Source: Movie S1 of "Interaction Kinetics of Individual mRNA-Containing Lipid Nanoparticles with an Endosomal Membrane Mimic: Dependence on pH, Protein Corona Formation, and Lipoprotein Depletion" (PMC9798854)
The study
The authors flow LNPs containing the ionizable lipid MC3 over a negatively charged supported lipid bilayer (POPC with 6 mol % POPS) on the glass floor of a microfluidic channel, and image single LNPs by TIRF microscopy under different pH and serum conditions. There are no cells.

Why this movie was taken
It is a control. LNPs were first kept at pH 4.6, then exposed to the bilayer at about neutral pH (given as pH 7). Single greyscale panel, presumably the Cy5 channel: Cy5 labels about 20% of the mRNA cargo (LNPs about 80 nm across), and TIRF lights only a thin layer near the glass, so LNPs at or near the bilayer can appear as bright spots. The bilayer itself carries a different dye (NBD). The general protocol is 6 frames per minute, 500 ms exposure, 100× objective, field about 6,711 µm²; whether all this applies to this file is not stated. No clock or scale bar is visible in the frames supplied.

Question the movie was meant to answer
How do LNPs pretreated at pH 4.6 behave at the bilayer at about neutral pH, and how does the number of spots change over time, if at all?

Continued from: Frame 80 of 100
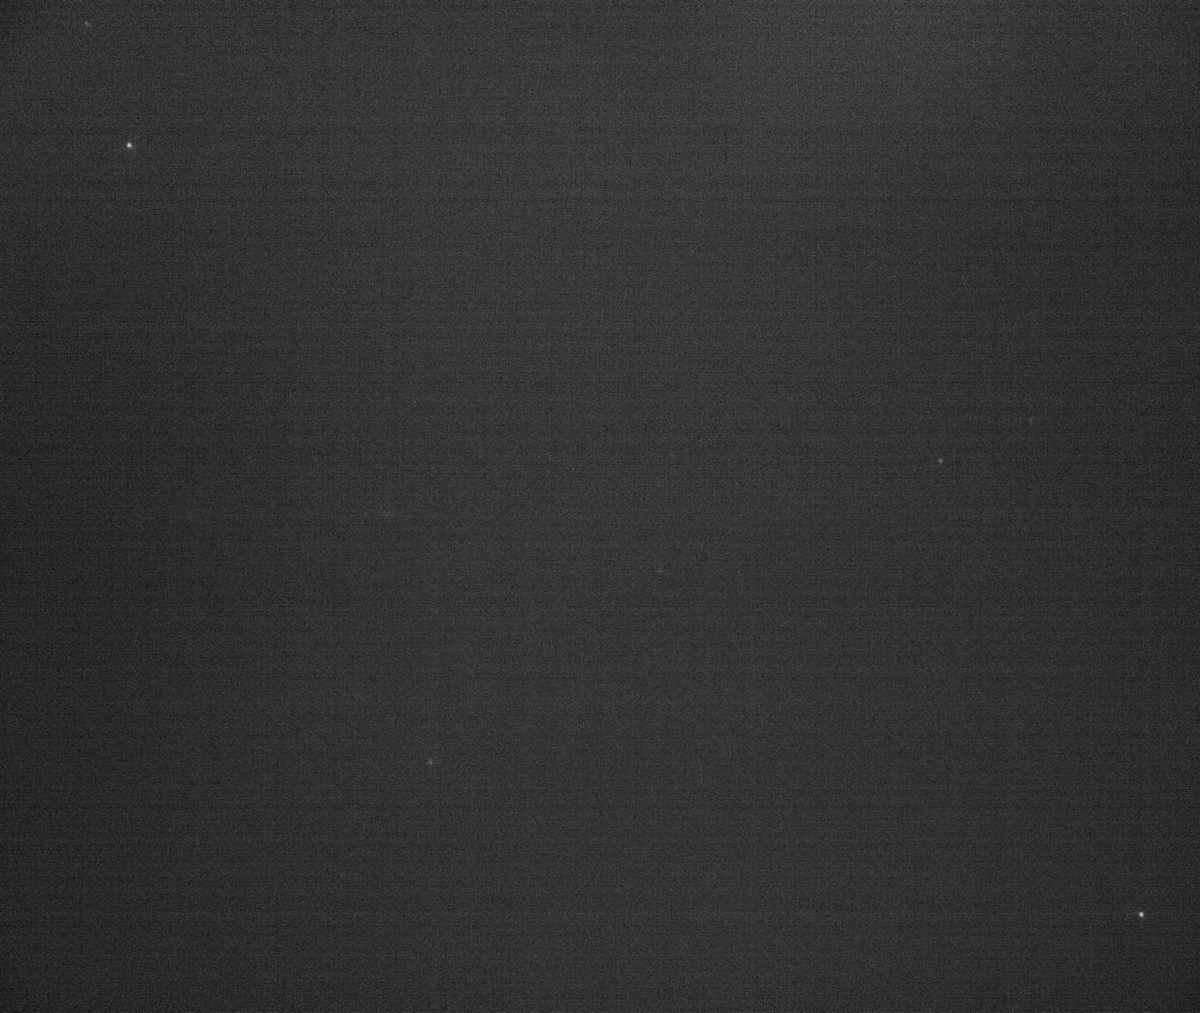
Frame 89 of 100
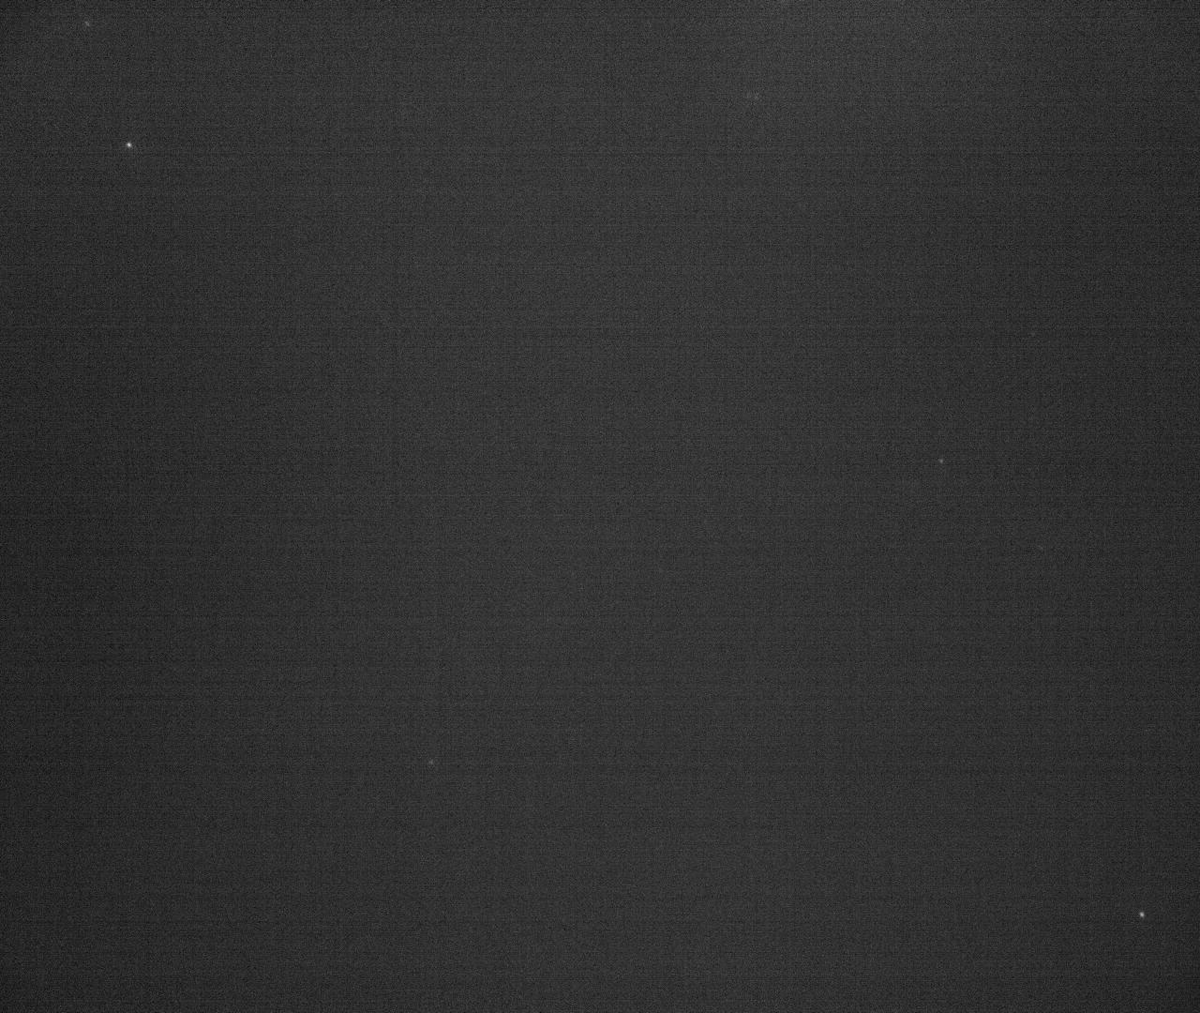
The five clear LNPs stay bound and no equally clear one has joined since frame 72, nearly three minutes at the general protocol's rate, but dim particles are still being captured. The small point untested at frame 80 keeps its place, though it sinks close to the noise now. Another, in the right half, is held from about frame 82. With the three dim points held since frames 61, 65 and 73, about ten particles are now bound. Bright LNPs are few enough that their gap could be chance.

The oldest LNP has been held for almost nine minutes. None of the five moves or spreads, and their signal continues to fade slowly rather than drop, so binding shows no clear step toward fusion and mRNA release. The dim ones may carry few dyes, or be single labelled mRNA molecules rather than whole LNPs, which this channel cannot tell apart.

Broader smudges, for example at frames 83 and 84, vanish by the next image. Contacts thus seem to range from brief to lasting, and acid pretreatment has not made most LNPs firmly adhesive. A smudge new at frame 89 is untested.

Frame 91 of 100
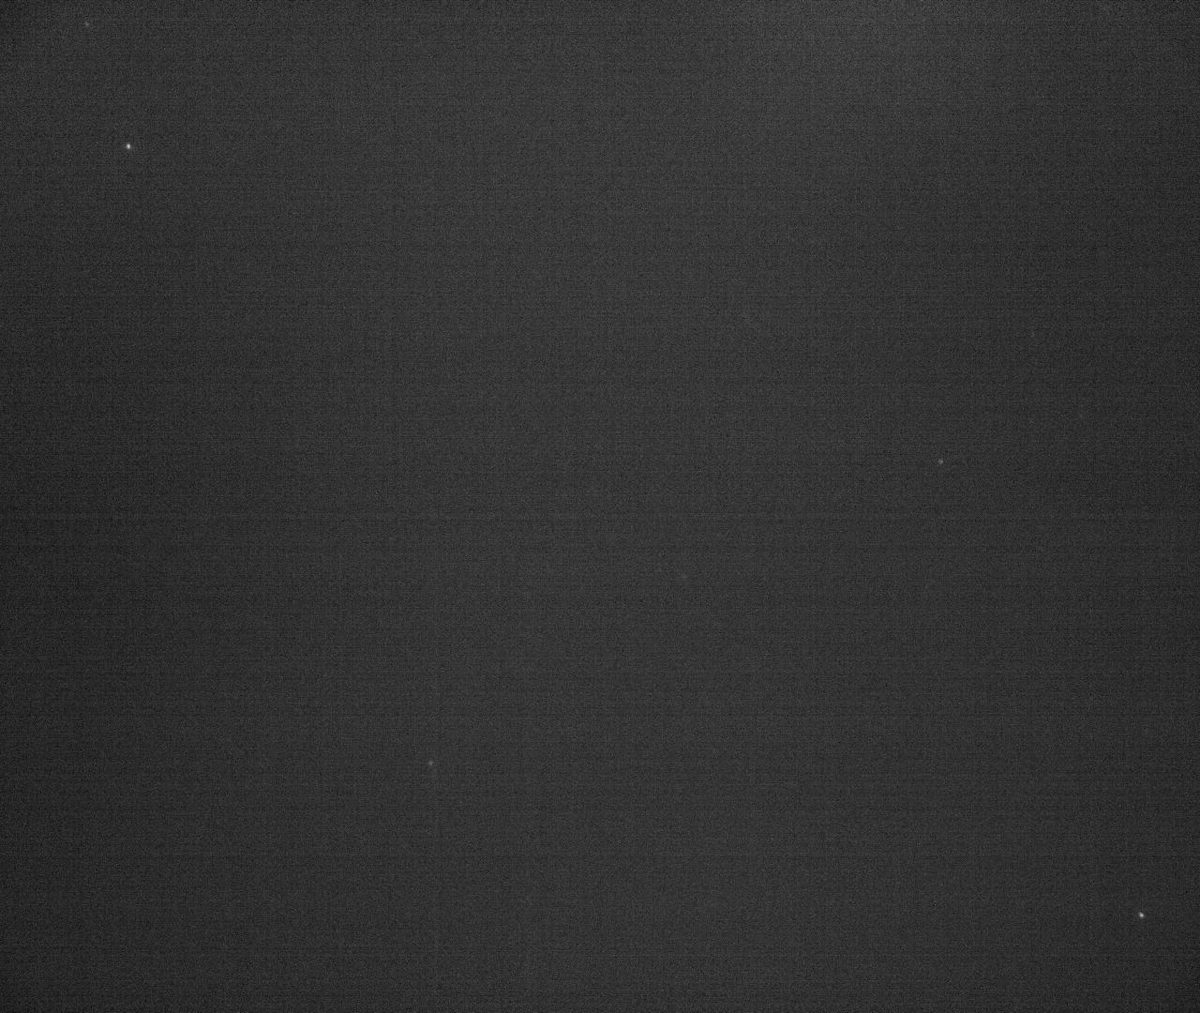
The five clear LNPs stay bound and gain no confirmed bright sixth, so firm binding and passing contact still look like two distinct outcomes. Counted from arrest, and at the general protocol's rate, the five have together been held for nearly 28 minutes without one clear loss, whereas most brief signals vanish within one or two frames. A single weak bond would rarely last that long at pH 7. Many contacts per particle, or trapping at a bilayer defect, would explain it better. Their positions relative to one another stay steady to about a tenth of a micrometre over minutes, far less movement than the creep reported for MC3 LNPs tethered to a bilayer near pH 7.4 (PMC12673520), which supports pinning.

The dim bound points persist as well, though several are barely above noise in any one frame. The smudge untested at frame 89 is gone by frame 90. The weak signal just below mid-field at frame 90 lies where a dim particle has been held since frame 80. In the current frame a brighter smudge appears about 2 µm away; it could be that particle shifting, or a different visitor passing close by.

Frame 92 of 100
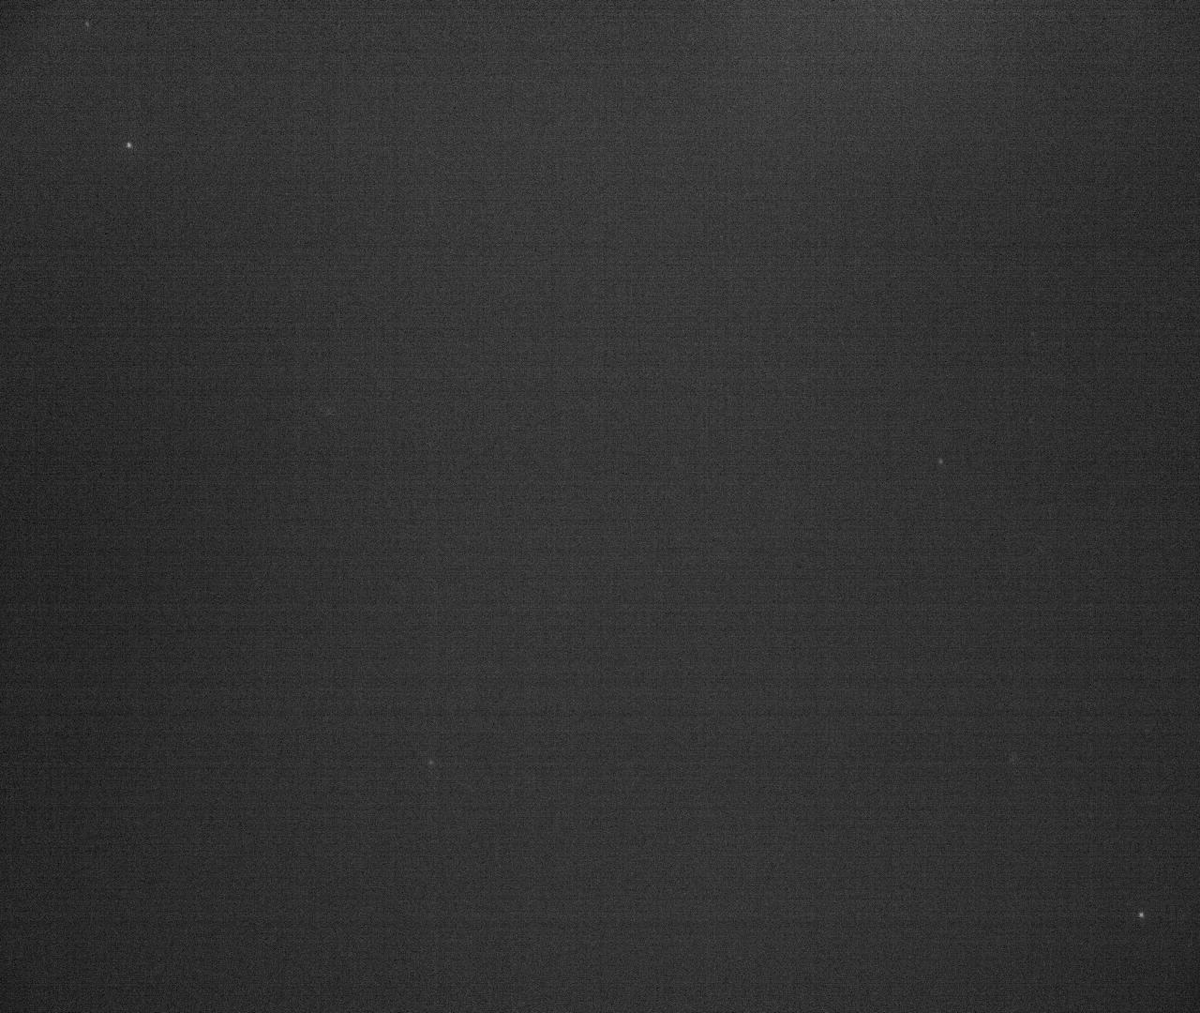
The five clear LNPs stay bound and no bright sixth joins them, while loose contacts keep turning over. The smudge that appeared just below mid-field at frame 91 is gone from its place, with nothing clear a couple of micrometres further on, so the idea of one tethered particle moving along the bilayer gains no support. Two new faint smudges appear far apart, so if both are LNPs, they cannot be a single wandering particle. Frequent replacement with little accumulation suits particles whose mostly neutral MC3 gives POPS little to hold.

The dim captures beyond the LNP in the right half of the field keep their places, the oldest now held for about five minutes at the general protocol's rate. They arrived at different times and shift with the clear LNPs when the whole field drifts slightly, so a fixed camera flaw cannot explain them. They may be bound LNPs carrying little labelled mRNA, or single mRNA molecules that reached the bilayer without a particle.

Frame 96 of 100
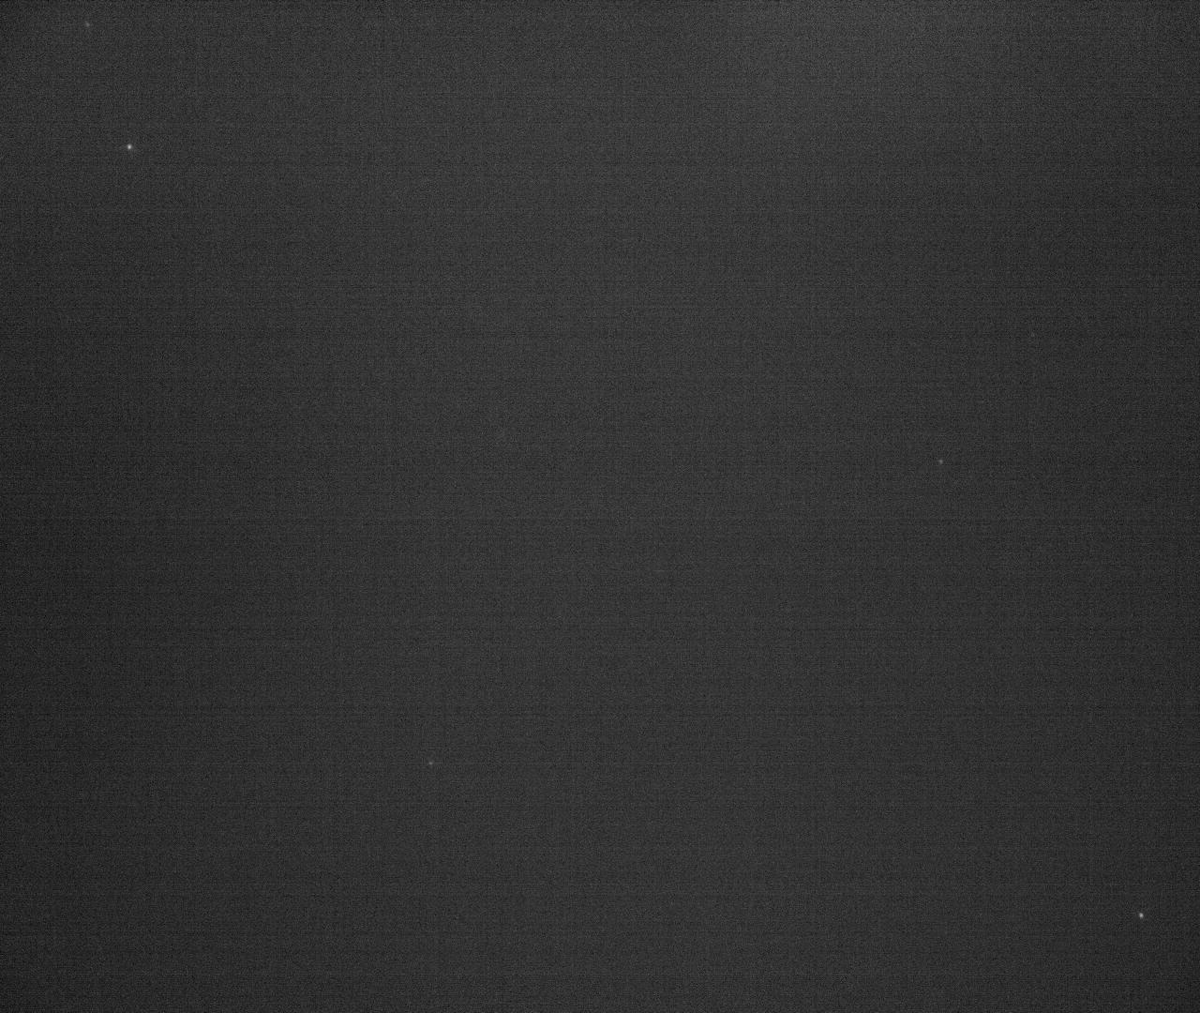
The five clear LNPs keep their places and no bright sixth joins them, so the bilayer ends another 40 seconds, at the general protocol's rate, with the same small bound minority. The oldest has now been held for about ten minutes. The LNP in the lower field looks weaker at frame 95 but partly recovers at frame 96, so I read no release or detachment into that dip, only the slow fading that all five share.

Loose contacts continue without accumulating. Both smudges from frame 92 are gone by frame 93, and a weak one about 4 µm from the LNP in the right half at frame 95 has vanished by the current frame, when another faint smudge appears near mid-field. If these are LNPs, their mostly neutral MC3 still rarely secures them.

The dim captures in the right half fade in and out of the noise from frame to frame but recur at the same places, the longest-held clearly visible again now. They therefore look bound, and are growing harder to see as they dim like the brighter LNPs.

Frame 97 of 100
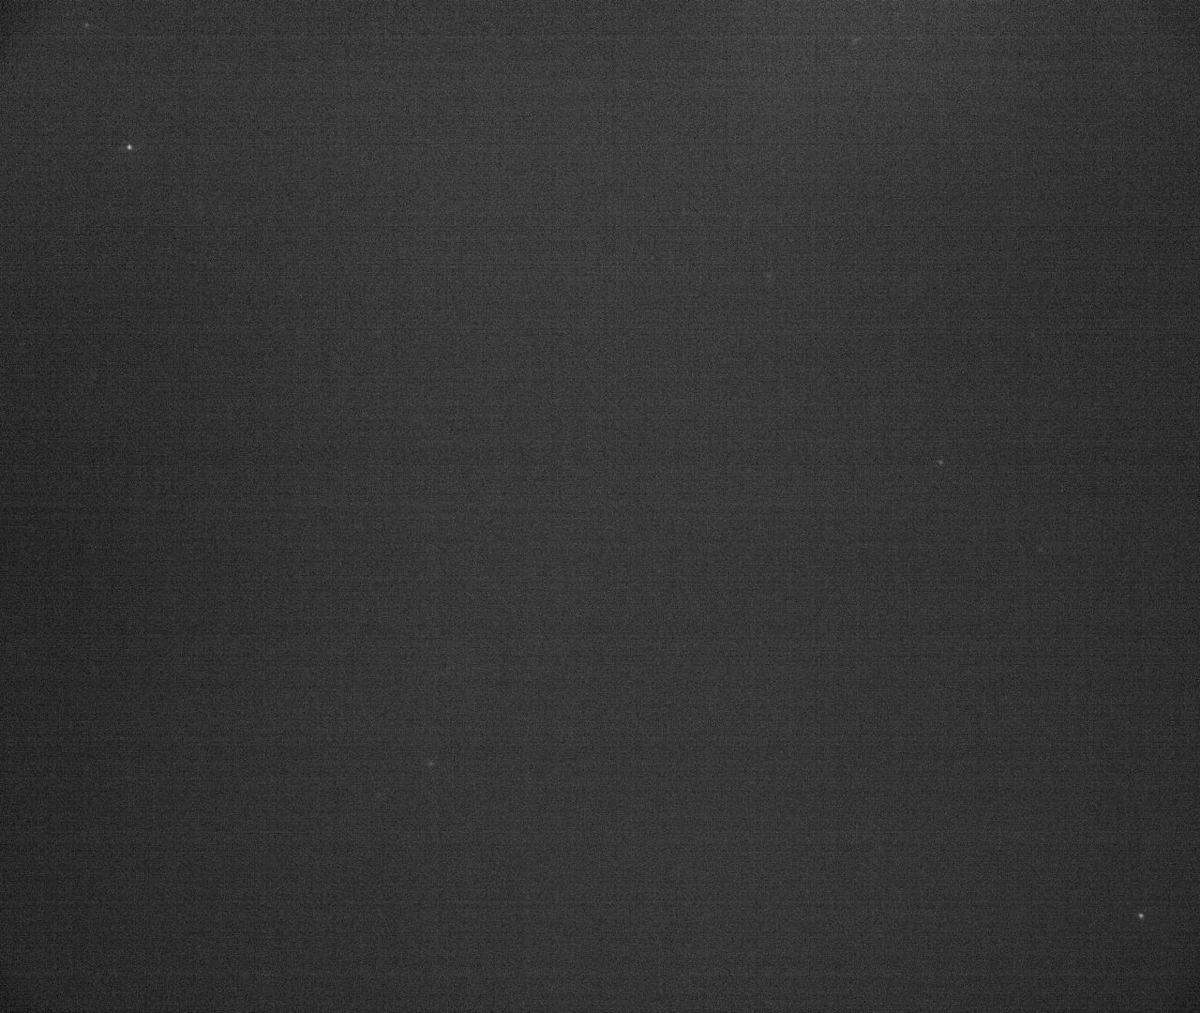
The bilayer keeps its five clear LNPs and loses one loose visitor while gaining others, so brief contact continues beside stable binding. The mid-field smudge from frame 96 has left its place. A weak signal appears near the upper edge and a fainter smudge lies nearly 19 µm from it, if the stated field applies. If both are LNPs, they are separate particles, since one signal this compact could not be in two places in a single exposure. The upper one is the clearer candidate for capture, but only three frames remain to test it.

Among the dim captures, the longest-held one is weaker in this frame, while the one held since about frame 82, also beyond the LNP in the right half, stands out more. Such flicker suits particles with few labelled mRNAs, blinking or bobbing within the TIRF layer close to the noise limit. Their repeated return to the same places shows that they are held, so the five clear LNPs are a minimum count of what has bound.

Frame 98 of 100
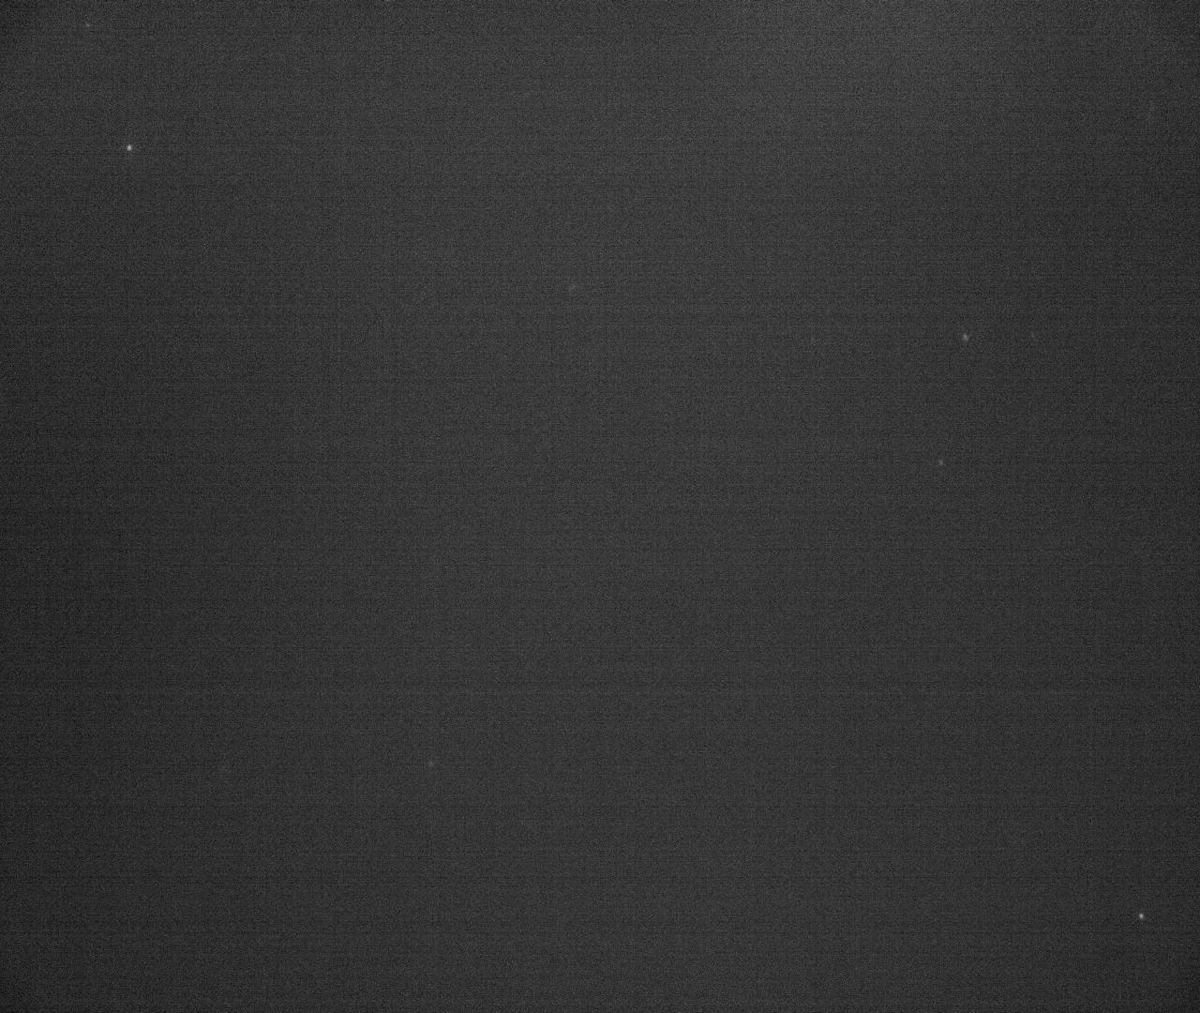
The bilayer meets its clearest new visitor since the fifth LNP landed at frame 72: a compact Cy5-mRNA spot, somewhat brighter than the nearby LNP in the right half, appears about 9 µm from it, if the stated field applies. Nothing was resolvable there one frame earlier, so the particle arrived within about 10 seconds at the general protocol's rate. Its shape is close to that of a held LNP, so it probably paused for much of the exposure, but only the last two frames can show whether it arrests.

The upper candidate from frame 97 has failed: it and the fainter smudge have both left their places, and a new weak smudge lies in the upper middle. The five bound LNPs stay fixed without spreading, and the longest-held dim point is visible again at its place. Particles are therefore still reaching the surface, so a complete exhaustion of supply cannot explain why no bright LNP has been captured since frame 72. Chance, a loss of free sticky sites, or poor retention of mostly neutral MC3 could.

